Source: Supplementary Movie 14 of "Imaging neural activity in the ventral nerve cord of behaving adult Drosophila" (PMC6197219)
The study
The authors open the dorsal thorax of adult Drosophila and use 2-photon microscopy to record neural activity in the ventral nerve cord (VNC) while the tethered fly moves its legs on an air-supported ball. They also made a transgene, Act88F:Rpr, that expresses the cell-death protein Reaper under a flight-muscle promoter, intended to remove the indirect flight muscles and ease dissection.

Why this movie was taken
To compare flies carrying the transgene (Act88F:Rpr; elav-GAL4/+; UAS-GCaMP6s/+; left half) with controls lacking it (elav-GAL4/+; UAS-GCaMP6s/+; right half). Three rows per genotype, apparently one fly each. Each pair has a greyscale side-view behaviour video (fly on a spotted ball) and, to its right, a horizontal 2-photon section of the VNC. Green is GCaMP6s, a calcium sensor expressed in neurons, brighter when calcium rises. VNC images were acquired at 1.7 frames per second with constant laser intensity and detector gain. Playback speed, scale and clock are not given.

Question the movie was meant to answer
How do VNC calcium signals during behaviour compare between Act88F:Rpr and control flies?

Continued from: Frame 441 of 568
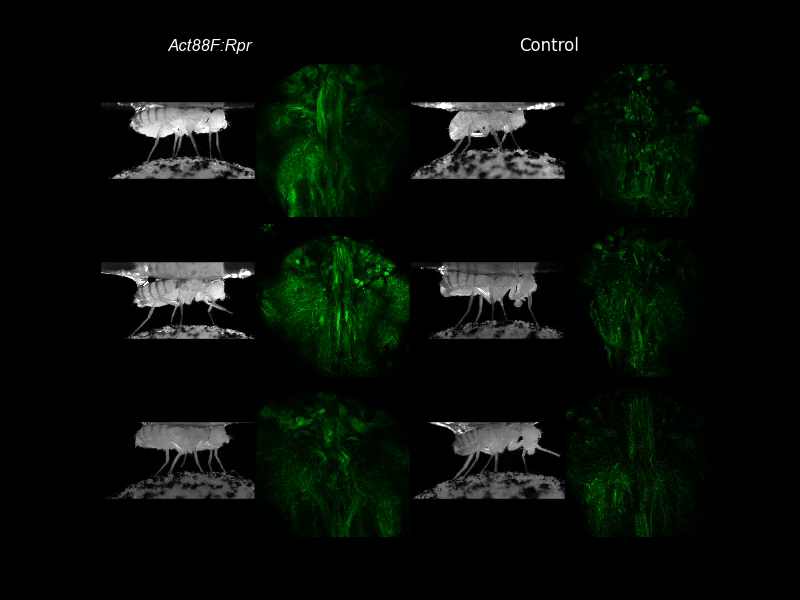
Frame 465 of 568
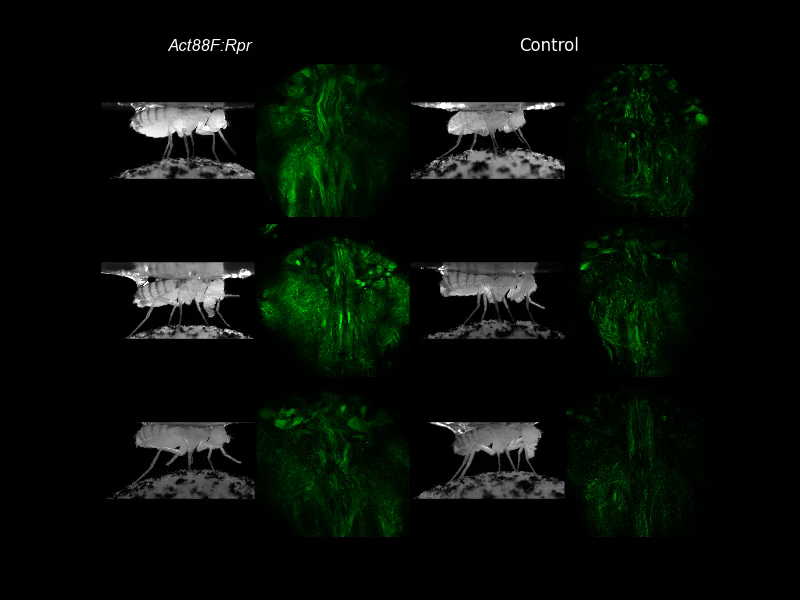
The second Act88F:Rpr cord shows high neuropil signal without walking. GCaMP6s rises on both sides in the section shown as the forelegs have just been replanted, and the ball then stands still while the proboscis extends and a foreleg is raised again. Recent foreleg work, posture and sensory feedback could all sustain it, so walking is not the only state that engages this cord; some somata and fine fibres rearrange too, so displacement may add to it.

The second control walks with rising neuropil signal, and its cord moves between recurring positions. S-shaped axons return around a hind-leg lift and proboscis withdrawal, then a bright lateral soma and transverse fibres appear as a foreleg reaches. The soma resembles one seen at the same lateral edge earlier.

The third control stops walking at about frame 452. Its posterior neuropil dims while its tracts hardly fade and its anatomy changes little, so calcium is probably falling. The first control is still walking, with neuropil near its highest level before it begins to ease. In Act88F:Rpr, the first cord's axons bend while the fly walks, and the third loses its midline kink as somata enter view, again mainly mechanical.

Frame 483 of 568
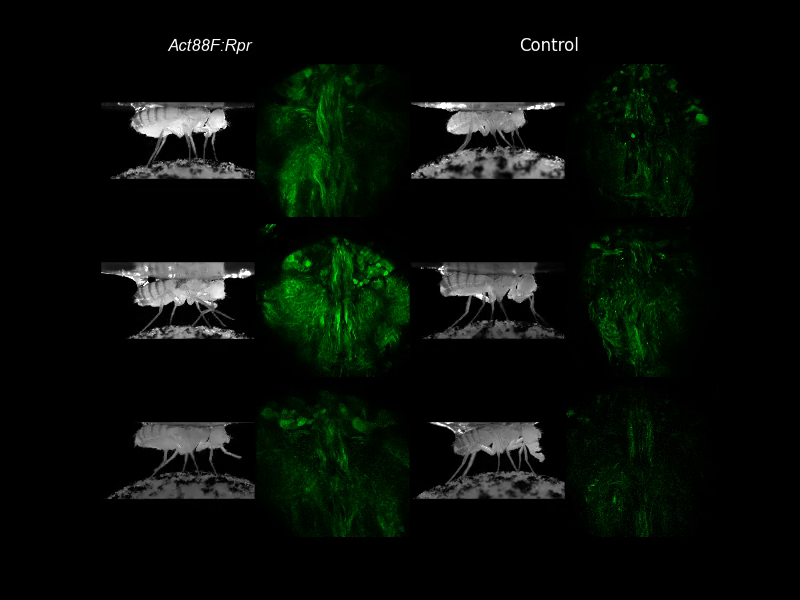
The second Act88F:Rpr cord reaches its highest neuropil signal of the movie, about 2.2 times its lowest standing level, while the fly stretches both forelegs out before its head and crosses them, probably rubbing them, and steps only briefly. Ongoing premotor drive and foreleg feedback would fit, and the signal is not tied to walking speed or one pose. Anterior somata also enlarge and fill in on both sides as the midline axons rearrange, so displacement adds to it.

The second control walks with high signal. Its bright lateral soma disappears in the one new section that arrives here, around the time a hind leg is lowered. The apparent stability before that is simply the same section held on view, so it cannot show whether the lift strained the cord.

The first Act88F:Rpr cord's anterior axons draw together early while the fly walks. The first control's neuropil eases as its walk slackens, with nearly unchanged anatomy. The third control stands and extends its proboscis as tracts and posterior neuropil dim further with little rearrangement, which is consistent with calcium still settling after walking.

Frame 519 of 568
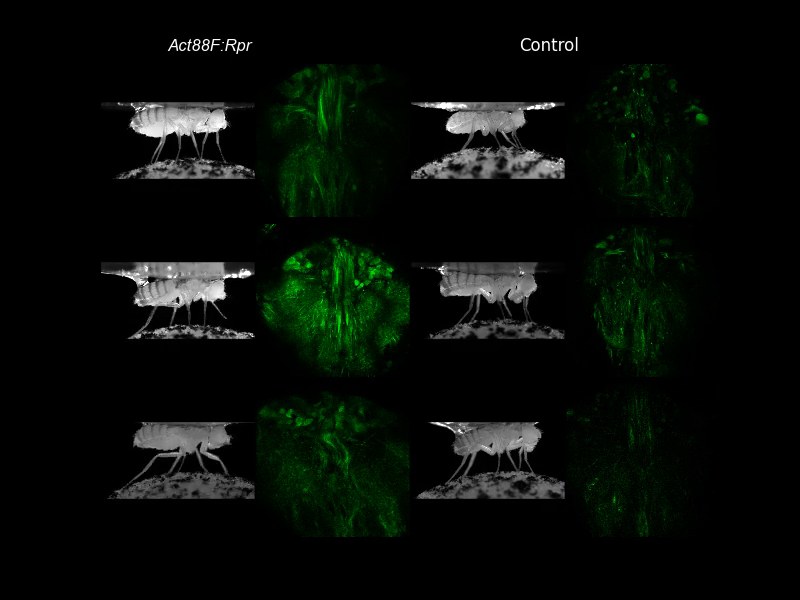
The first Act88F:Rpr fly, after walking almost without pause since frame 59, slows and stops at about frame 506, and its cord quietens. GCaMP6s declines through the posterior neuropil by about a third while the anterior tracts fade much less. Reduced premotor drive and leg feedback would fit. A thick posterior axon thins and the midline tracts straighten, so a slow depth change may contribute, but successive sections become nearly identical in structure while the dimming continues.

Controls show the same. The first control has stopped by about 488, and its neuropil dims with almost unchanged anatomy. The second control's signal also falls as its walk slackens, although its curved posterior fibres abruptly give way to straighter, finer ones just after a foreleg reach, favouring some displacement.

The second Act88F:Rpr fly stays engaged. It uncrosses its forelegs, walks, tucks a leg under its body and thrusts a foreleg forward, with neuropil GCaMP6s high on both sides and only slightly lower by the end. The third Act88F:Rpr cord straightens, then kinks again as its legs spread into a wide stance. The third control stands and withdraws its proboscis with little cord deformation, further weakening proboscis movement as a general cause.

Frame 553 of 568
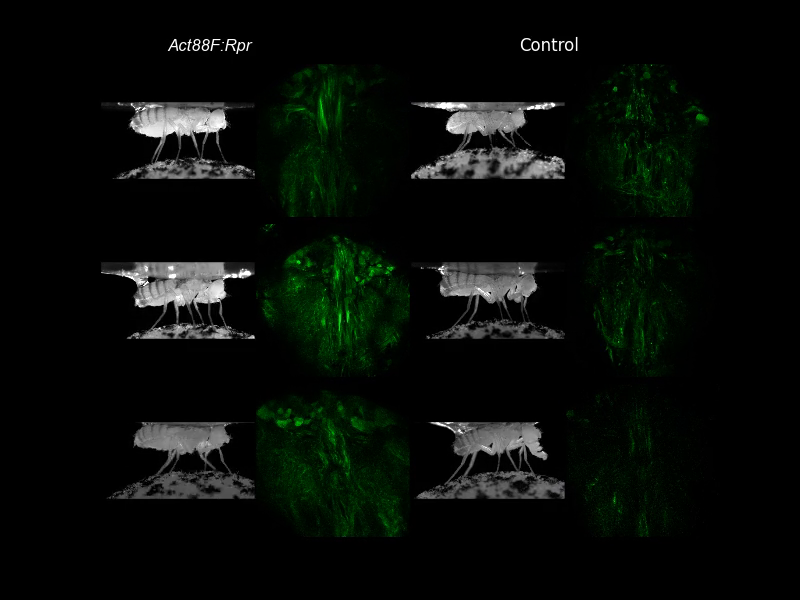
Leg circuits quieten in three flies as they come to rest. The second Act88F:Rpr fly slows, shifts its legs and stops at about frame 558, and neuropil GCaMP6s falls by about two fifths on both sides while the midline tracts stay bright. The anterior somata shrink, so displacement adds something, but the last two sections are closely alike, so reduced premotor drive and leg feedback probably dominate. The first Act88F:Rpr fly stands motionless as its posterior neuropil keeps fading with stable anatomy. The second control stops at about 529 and its neuropil settles in the same way, so this decline does not depend on the transgene.

The first control does the reverse. Its posterior neuropil brightens by about a third as it starts to walk at about 549. Its midcord spot is lost as posterior fibres emerge, so a depth change is mixed with a probable locomotor rise.

The third Act88F:Rpr fly walks and reaches repeatedly; the kink in its axons unfolds into longer strands in a later section, too coarsely sampled to tie to a particular leg movement. The third control stands, extends its proboscis and keeps it out with little cord change, again separating the two.

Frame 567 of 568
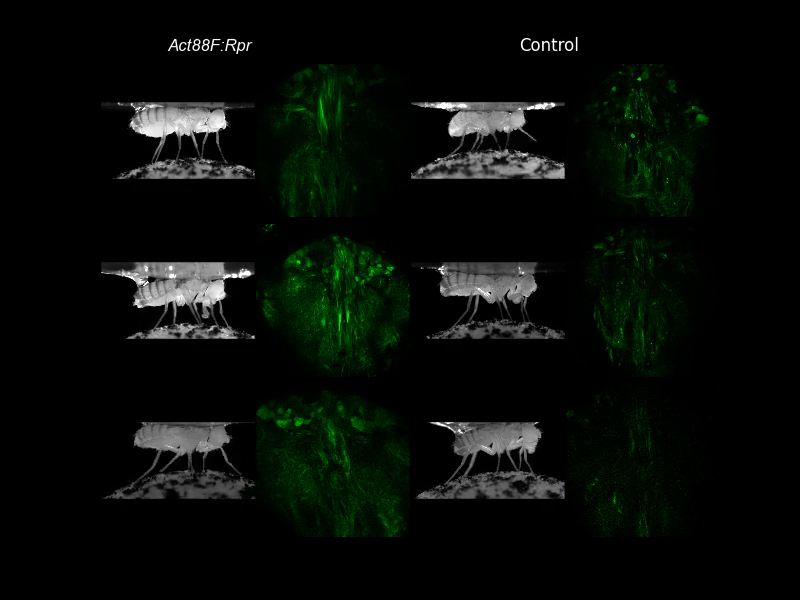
The first control fly's leg circuits drive a vigorous walk: the ball turns steadily as it raises a foreleg until nearly horizontal, folds another leg beneath the body, replants the foreleg, then reaches again. Its cord is renewed only once here, at about frame 563, so the lack of change during the first reach means only that no new section had arrived. The new section keeps neuropil GCaMP6s high, and the midcord spot reappears as the posterior fibres rearrange. The same exchange has happened before in this fly, so the cord has probably returned to a previous depth rather than one cell beginning to fire.

The second Act88F:Rpr fly extends its proboscis, the third walks and plants a reaching foreleg in a wide stance, and the third control withdraws its proboscis. Their sections, and those of the other two flies, which barely move, are not renewed, so these movements say nothing about the cords' responses.

Overall, legs and proboscis work in both genotypes, and neuropil signal in both rises with walking and falls with standing. Displacement and only three flies each still preclude a precise comparison of response size.

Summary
The ventral nerve cord links descending commands to premotor networks and leg motor neurons, and leg sense organs report back to it. GCaMP6s reports calcium in these neurons, but each section takes about 0.6 s, too slow to resolve steps; sections renew about every 17 frames, so the movie spans about 19 s.

All six flies start walking between frames 57 and 63. Neuropil signal rises in every cord around that onset, stays raised during walking and generally falls on standing. The second Act88F:Rpr cord brightens from 54 to 140, falls by 209 while standing, rises from 243 to 294 with walking, falls by 363, then peaks from 466 to 500, partly while both forelegs work together before the head, and falls by 552. The first Act88F:Rpr fly walks almost continuously from 59, and its cord stays bright until it slows; it then fades from 484 to 553. Controls do the same: the first dims to 374 at rest and rises again by 442, the second dims from 276 to 362, and the third peaks at 226–243 and dims by 346.

Cord movement is superimposed. The third control's axons buckled by 226 and straightened by 277, and sections change most during walking in the second and third controls.

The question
The movie answers this partly. Signal in both genotypes follows locomotor state, with displayed neuropil signal varying about 2.3–3.2-fold in Act88F:Rpr flies and 2.1–4.0-fold in controls, and falling over roughly one to two seconds after walking slows or stops. The transgene has therefore not silenced the cord or abolished leg control. Absolute signal was brighter in the first two Act88F:Rpr cords, but the third was as dim as controls, so that difference is not consistent. With three flies each, unmatched depths, unknown display scaling and no reference fluorophore, equal or altered activity cannot be established. Flight-muscle loss is not shown.

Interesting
First, broad neuropil signal tracks walking. Displacement alone is an unlikely cause, because falls continue while standing cords barely change shape (first control 494–511, second control 311–362). In the paper's two-colour recording of another fly (Supplementary Movie 2), GCaMP6s roughly doubles with movement bouts while tdTomato does not rise. Brain-wide activity also follows walking bouts (PMC10168698). Confidence is high for the association and low for the split between drive and feedback; silencing leg sensory neurons would test it.

Second, the second Act88F:Rpr cord was brightest during paired foreleg movement with little walking (466–483) but stayed low during proboscis extension with planted legs (346–363). Foreleg rubbing may engage this section strongly. Confidence is moderate for the association, since displacement adds to it; the same section in more flies, with a calcium-insensitive reference, would test it.

Third, cords revisited earlier positions: the first control's midcord spot came and went with posterior fibres (151, 305, 545, 563), and the third control's axons buckled and straightened. The tissue is probably strained reversibly. Confidence is high for movement and low for its source; volumetric imaging alongside gut and leg tracking could identify it.

